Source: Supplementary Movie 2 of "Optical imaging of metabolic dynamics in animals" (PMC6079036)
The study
The authors give animals or cells heavy water (D2O), so that newly made molecules carry carbon-deuterium (C-D) bonds, and image these bonds by stimulated Raman scattering (SRS) microscopy. Ordinary carbon-hydrogen (C-H) bonds are imaged to report the pre-existing pool of molecules.

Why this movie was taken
It is the C-H lipid recording of a set made in the ear skin of an intact, isoflurane-anaesthetised mouse that drank 25% D2O for 9 days; companion movies show the C-D channel and an off-resonance control. The ear was held between a cover slip and a glass slide on a warmed stage. SRS was tuned to 2845 cm-1 (CH2 stretching, mainly lipid). No fluorescent label was used. One panel, 50 frames, shown in a black-red-yellow intensity scale, apparently with yellow brightest. Blood cells can add two-photon absorption signal that is not lipid. The target is sebaceous glands under the skin; nothing is labelled in the frames. Frame interval and scale are not given.

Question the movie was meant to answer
Where is C-H lipid signal found in this living tissue, and what, if anything, changes during the recording?

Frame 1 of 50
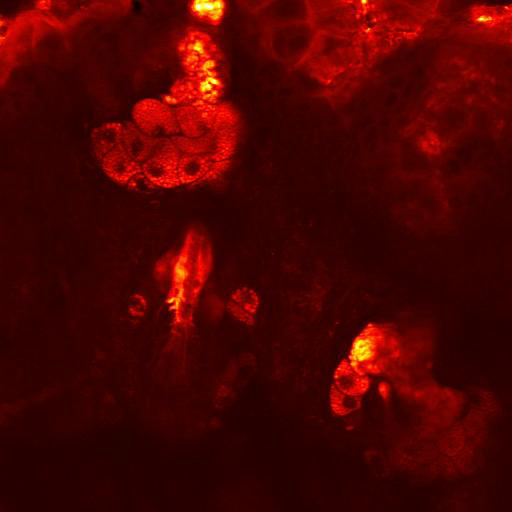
Sebaceous glands fill mouse ear skin with lipid-making cells, and here they stand out without a label because their stored CH2-rich lipid gives strong SRS signal against a lipid-poor dermis. Sebaceous glands are known to work by holocrine secretion: basal progenitors divide at the edge, daughters move inward while packing themselves with triglycerides, wax esters and other lipids, then burst and release sebum through a duct into the hair canal. The largest gland appears to show this sequence in space. Its outer sebocytes are intact, with dark, lipid-poor nuclei surrounded by fine droplets, while the strongest signal lies in coarse clumps leading away from the lobule, probably late-stage sebocytes and sebum in the duct. A second gland has two nucleated sebocytes beside a similarly intense mass. The elongated structure between them is probably a hair follicle, where sebum or pigment absorption could contribute, and the small droplet-filled profiles flanking it are probably sebocytes cut at their edge. The outlined cells near the upper border are probably epidermal.

This channel shows total C-H lipid, dominated by the existing pool; the companion C-D channel addresses synthesis during the nine days of D2O. One frame shows standing stores, not turnover, so the recording now tests whether anything moves or changes.

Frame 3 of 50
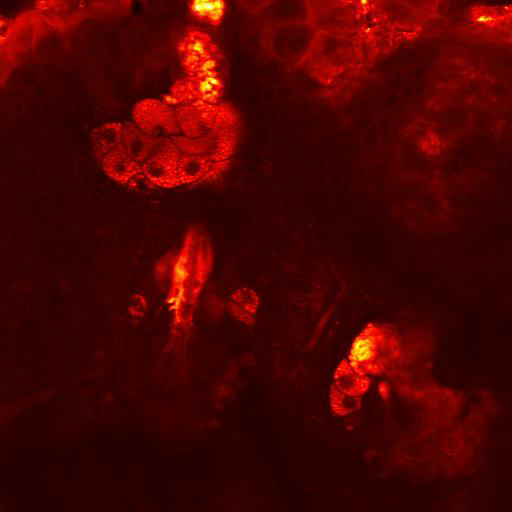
Blood is probably moving through a dermal capillary beside the second gland. By frame 3 a narrow, bent, tube-like segment stands out from the dermis there, where frame 1 shows almost nothing and frame 2 only a faint trace. Such a fast, local gain is hard to explain by new lipid. Red cells filling the vessel fit better: their haemoglobin can add two-photon absorption signal, and their membranes and the plasma lipoproteins some true CH2 signal. The companion off-resonance recording supports this, because signal flickers along the same path there while the glands lose their strong signal. Capillary flow is known to be uneven, so a vessel can look empty and then fill. A local shift in depth could also bring a vessel into view; repeated coming and going beside a still gland would favour flow.

The sebocytes keep their nuclei, droplets and borders, and the duct-side clumps stay put, so the glands show no visible secretion or cell rupture. That is expected if their turnover takes days.

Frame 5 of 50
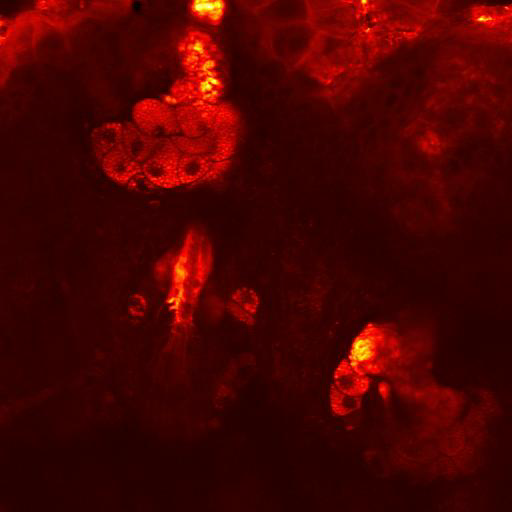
The presumed capillary beside the second gland probably carried a passing train of red cells and then lost it. Its signal is patchy at frame 3, becomes a more continuous bent line reaching further along the same path at frame 4, and is gone by frame 5. Stored lipid could hardly be laid down and cleared along a whole tube this quickly, whereas blood can enter and leave within a frame or two. The empty vessel at frame 5 would then hold mainly plasma, which lacks the haemoglobin that red cells carry.

The nearby sebocytes keep the same nuclei and droplet patterns while the line comes and goes, which weakens the focal-shift explanation. A small local movement, for instance with breathing, remains possible after only one such cycle. No single cell can be followed, so flow direction is unknown.

The glands and the duct-side lipid do not visibly change, so the lipid stores look stable while the blood signal beside them is transient.

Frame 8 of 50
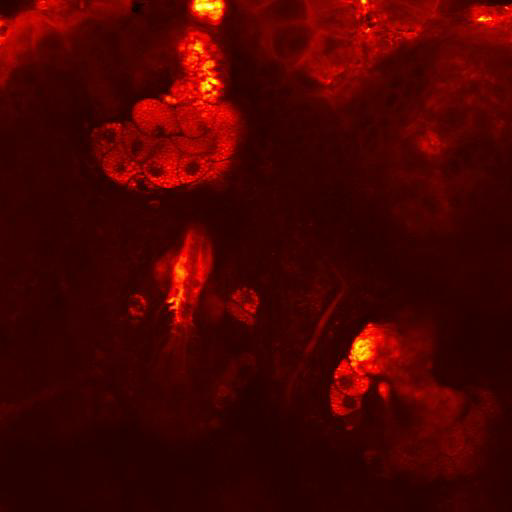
The presumed capillary beside the second gland has filled again, which strengthens the case for intermittent blood flow. The vessel shows almost no signal at frames 5 and 6 and only short, faint streaks at frame 7. By frame 8 it is a nearly continuous tube along the same bent path as before. The streaks may be the first few red cells, or cells caught for only part of the scan, and the smoother line a denser column whose cells blur together. Stored lipid would not be expected to leave and return to one path like this.

Repetition alone does not exclude motion, because breathing could also move a thin vessel in and out of focus. However, the sebocyte nuclei and droplets next to it stay sharp and unchanged, so any such shift would have to be very small or local.

The glands and duct-side clumps again show no visible release or rupture.

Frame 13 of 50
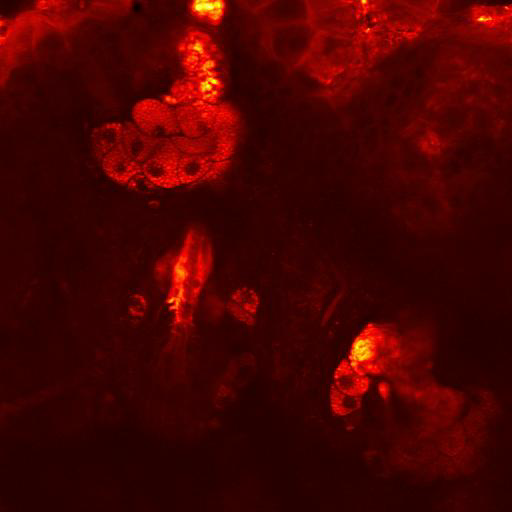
The presumed capillary beside the second gland goes through another cycle, probably as red-cell columns alternate with cell-poor plasma. Its signal shortens mainly to the straight middle stretch at frame 9, is nearly absent at frames 10 and 11, fills the same path at frame 12, and at frame 13 remains only in the part nearest the bend. The partial fillings could be the ends of cell columns, but because the image is built up by scanning, a moving column may also be caught only in part.

The signal has now peaked around frames 4, 8 and 12, so filling recurs about every four frames. Slow vasomotion could do this, as could heartbeat or breathing modulating flow and being sampled at the frame rate. Rhythmic tissue movement is less likely, because the surrounding dermis and the second gland's sebocytes do not vary with the vessel.

A faint crescent just beneath the largest gland, barely visible at frame 1, has about doubled in signal by now without moving, so a slower change is under way there too.

The sebocytes keep their nuclei and droplets, and the duct-side lipid stays in place, so the glands' stores still show no release on this timescale.

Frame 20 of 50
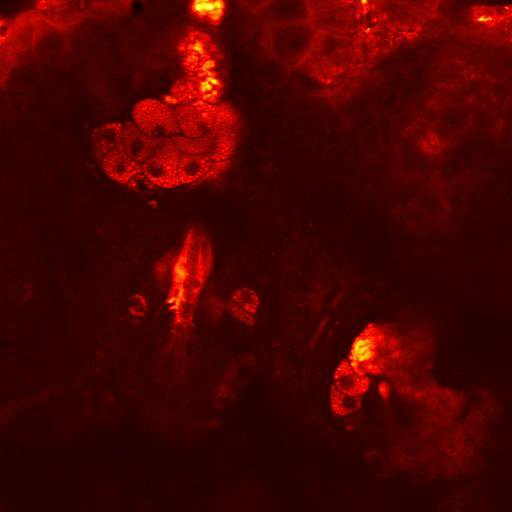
Red-cell columns separated by plasma gaps now look the likeliest cause of the changing signal in the presumed capillary beside the second gland. The vessel fades to almost nothing by frame 16 and carries a long continuous streak at frame 17. Only its far end, away from the bend, is faintly lit at frame 18, and its straight middle stretch is bright again at frame 19. At frame 20 two segments lie on the same path with a dark gap between them, where the vessel was filled one frame earlier.

A simple focal shift would not readily remove the middle while sparing both sides. The fillings at frames 17 and 19 also break the roughly four-frame spacing, so supply is not strictly rhythmic. Flow direction in this vessel remains unresolved.

A second, much fainter presumed vessel runs through the dermis on the opposite side of the hair follicle. Short patches appear along it at changing places between frames 15 and 20, as expected for separate clusters of blood cells. Companion recordings show flickering signal on the same course, including off resonance, which supports a vessel.

The crescent beneath the largest gland keeps brightening. The sebocytes keep their nuclei and droplets, and the duct-side lipid stays in place, so the glands still show no release.

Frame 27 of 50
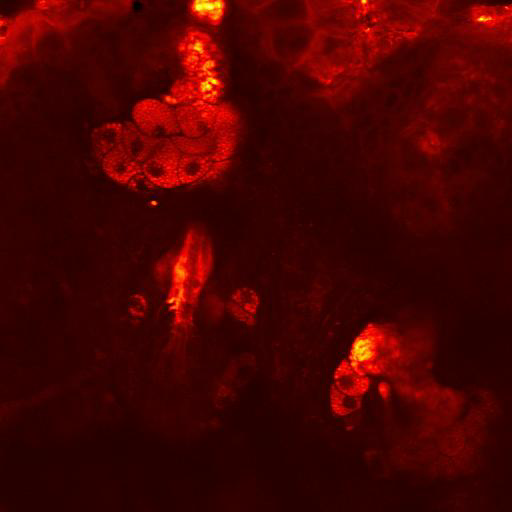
A small body just beneath the largest gland brightens sharply and may be blood-borne rather than lipid-rich. It has gained slowly since frame 1, still looks like a pale crescent at frame 20, then jumps from frame 21 and is compact and intense from 23 to 27. The place matters: companion recordings show a blood vessel bending round the base of the gland through this spot, with strong signal there even off resonance. A slow or lodged blood cell, or a clump of red cells, could therefore give this signal by absorption. A lipid droplet is not excluded, but new synthesis is unlikely to act so fast.

The fainter second vessel now shows the direction of its traffic. Patches step along it away from the largest gland, by about a third of the spacing between neighbouring sebocyte nuclei in each frame. In the companion recordings this vessel continues from the one at the gland's base.

The presumed capillary beside the second gland is continuous at frames 21 and 22, dark at 23, lit along its straight stretch at 25, broken at 26 and nearly absent at 27, which fits red-cell columns with plasma gaps.

The sebocytes and duct-side lipid show no release.

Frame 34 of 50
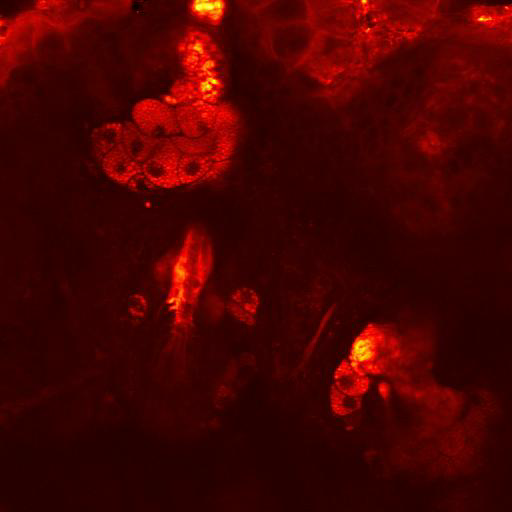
The small body beneath the largest gland is now travelling along the gland's base, away from the duct side. It covers slightly more than its own bright width by frame 34, while the sebocytes above it hold position, so general drift cannot explain it. Its track follows the vessel that companion recordings show at this place, and it heads toward the second vessel downstream. A white cell creeping along the vessel wall, or a clump of red cells being nudged along, would fit; no cell outline is visible, and a lipid droplet in a dermal cell just outside the vessel remains possible. Its signal falls from frame 27 to 31 and then holds to 34, so it is not fading steadily as it moves.

Patches in the second vessel keep running the same way, about fifteen to twenty times faster than the body. If the two segments are connected, the body is not being carried freely by that flow.

The presumed capillary beside the second gland fills abruptly at frame 28, is faint and broken at 31, then keeps its straight stretch lit from 32 to 34. That uneven filling fits irregular red-cell traffic better than a fixed rhythm.

The glands again show no release.

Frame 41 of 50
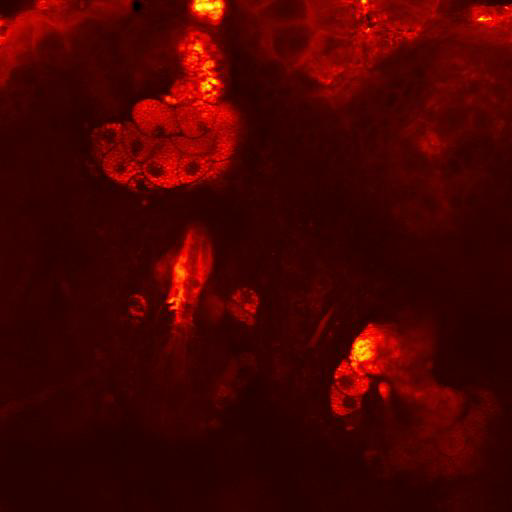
Blood traffic in the second vessel becomes invisible as the body at the base of the largest gland fades. Patches keep running away from the gland until frame 39, and none is distinguishable at frames 40 and 41. The body barely moves from frame 34 to 37, then dims sharply by 39 and is only a faint trace at 41, slightly further in its earlier direction. Because companion recordings show the two places joined by one vessel, a common cause is plausible: red cells may have stopped arriving and left plasma behind. In mouse brain, capillaries do stall, sometimes with white or red cells lodged inside (PMC8913696). Here a stall is a guess, since the joining segment is not visible in this movie and a small local depth change could hide a thin vessel. The neighbouring sebocytes stay equally sharp, so general focal drift is unlikely.

The presumed capillary beside the second gland nearly empties at frame 35, fills from 36 to 38, is almost dark at 39, and is lit over progressively shorter stretches at 40 and 41. Its traffic therefore continues, so any interruption is confined to one vessel.

The sebocytes and duct-side lipid still show no release.

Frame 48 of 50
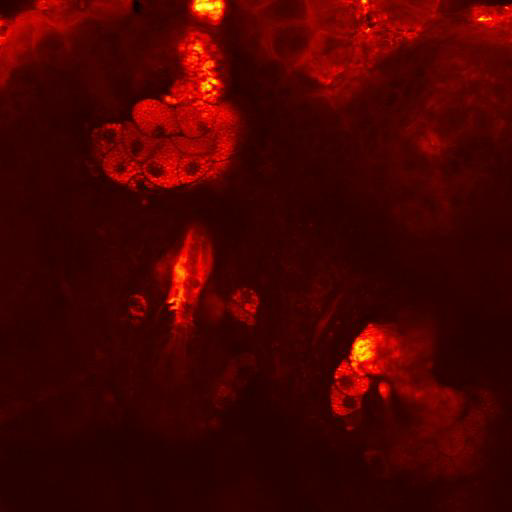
The presumed capillary beside the second gland keeps filling unevenly, still best explained by red-cell columns separated by plasma. Its signal extends beyond the straight stretch at frames 42 and 43, disappears at 44, is thinner at 45 and continuous again at 46. Only a short fragment remains at 47, and at 48 a faint, spindle-shaped streak lies partway along the same path.

The second vessel behaves differently. No passing patch can be made out along it from frame 42 to 47, and only a weak one appears at 48. Red-cell traffic there was probably interrupted or very sparse, while plasma could still have moved unseen. Two nearby vessels with such different histories point to local control or local obstruction of flow rather than to one movement of the whole tissue.

The faint spot left by the body beneath the largest gland stays where it was at frame 41, so there is no further evidence of travel.

The sebocytes keep their nuclei and droplets, and the duct-side lipid stays in place. Any sebum release is too slow or too small to see here.

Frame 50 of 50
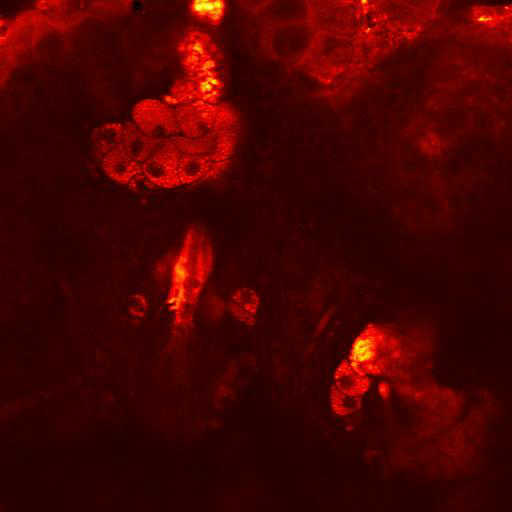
The presumed capillary beside the second gland is still refilling unevenly as the recording ends, most likely with columns of red cells separated by plasma. At frame 49 two lit segments lie apart on the path with a darker gap between them. By frame 50 the straight stretch holds a short, brighter segment, with a fainter one farther along. Flow direction cannot be read from these jumps. In the second vessel a weak patch again steps away from the largest gland from frame 48 to 50, so red-cell traffic there may be resuming.

The trace of the body beneath the largest gland hardly moves. The sebocytes keep their nuclei and droplets, and the clump pattern on the duct side is preserved. Over the movie the sebocyte signal falls by about 7%, mostly by frame 13, and the duct-side signal by about 14%. With the same cells and clumps in place, such a gradual loss could be optical and is not evidence of secretion.

C-H lipid thus sits mainly in sebocytes and probable sebum as a stable store, while the repeated changes lie in presumed vessels. Stability in this channel does not mean synthesis has stopped: slow renewal could replace lipid without changing the total, which is what the C-D channel tests.

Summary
Sebaceous glands store lipid in sebocytes, which in holocrine secretion are known to fill with droplets, move inward and rupture, releasing sebum through a duct. The largest gland shows stages consistent with this sequence from frame 1: intact, nucleated sebocytes packed with fine droplets lead to coarse, intensely CH2-rich clumps, probably late sebocytes and sebum. From frames 1 to 50, the sebocytes keep their nuclei, borders and droplet patterns, and no cell is seen rupturing or releasing sebum. Their signal fades by about 7% and the duct side by about 14%, without rearrangement.

The dermis is less still. A presumed capillary beside the second gland is nearly invisible at frame 1, continuous at 8, broken at 20, short at 41 and faintly segmented at 50; red-cell columns separated by plasma are the likeliest cause. A fainter second vessel, across the hair follicle, carries patches away from the largest gland, clearest from frames 20 to 39, shows none from 40 to 47, and weakly resumes at 48–50. A small body beneath the largest gland brightens from frame 1, is intense by 23–27, shifts along the gland's base by 34, and is only a trace from 41. It lies along a vessel seen in the companion recordings, so it may be blood-borne.

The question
The movie answers partly. Frames 1, 20 and 50 clearly show strong C-H signal in sebocytes, coarse duct-side clumps and a second gland, with weaker signal in probable epidermis and little in most of the dermis. The probable hair follicle is also strong, but pigment absorption may contribute. Identities rest on morphology, because nothing is labelled.

The gland stores show no visible rearrangement. The clear changes are the capillary's repeated filling (frames 3–5, 8, 17–20, 28, 41 and 50), the second vessel's directed traffic and its loss (20–47), and the small body's brightening and displacement (1–41). This channel alone cannot separate lipid from blood absorption, but the off-resonance companion shows flickering signal along both vessels while the glands lose their strong signal. It cannot reveal lipid renewal, and without a frame interval no absolute rates follow.

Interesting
1. The presumed capillary fills unevenly, sometimes leaving a dark gap (frame 20), with an early rhythm of about four frames that later fades. Intermittent red-cell traffic fits best: surrounding dermis and sebocytes do not vary with it, and the off-resonance channel flickers on the same path. The source of the rhythm is unknown; vasomotion, heartbeat or breathing are possible. Labelled plasma and red cells, faster line scans and physiological recording would test it.

2. The body beneath the largest gland moves past stationary sebocytes (frames 27–41) and fades as patches vanish from the second vessel (38–41). It may be a white cell or red-cell clump in one connected vessel, whose supply then stalled. The displacement and the loss of patches are measurable, but the shared cause is a guess and a lipid droplet outside the vessel remains possible. Plasma and leukocyte labels with z-stacks, and alternating on- and off-resonance frames, would decide.

3. Lipid texture changes from fine droplets in nucleated sebocytes to coarse, intense clumps duct-side (frames 1–50). Droplets may fuse or composition may change during maturation. The spatial difference is clear, but the process is inferred. Multi-wavenumber SRS and tracking labelled sebocytes over days would test it.

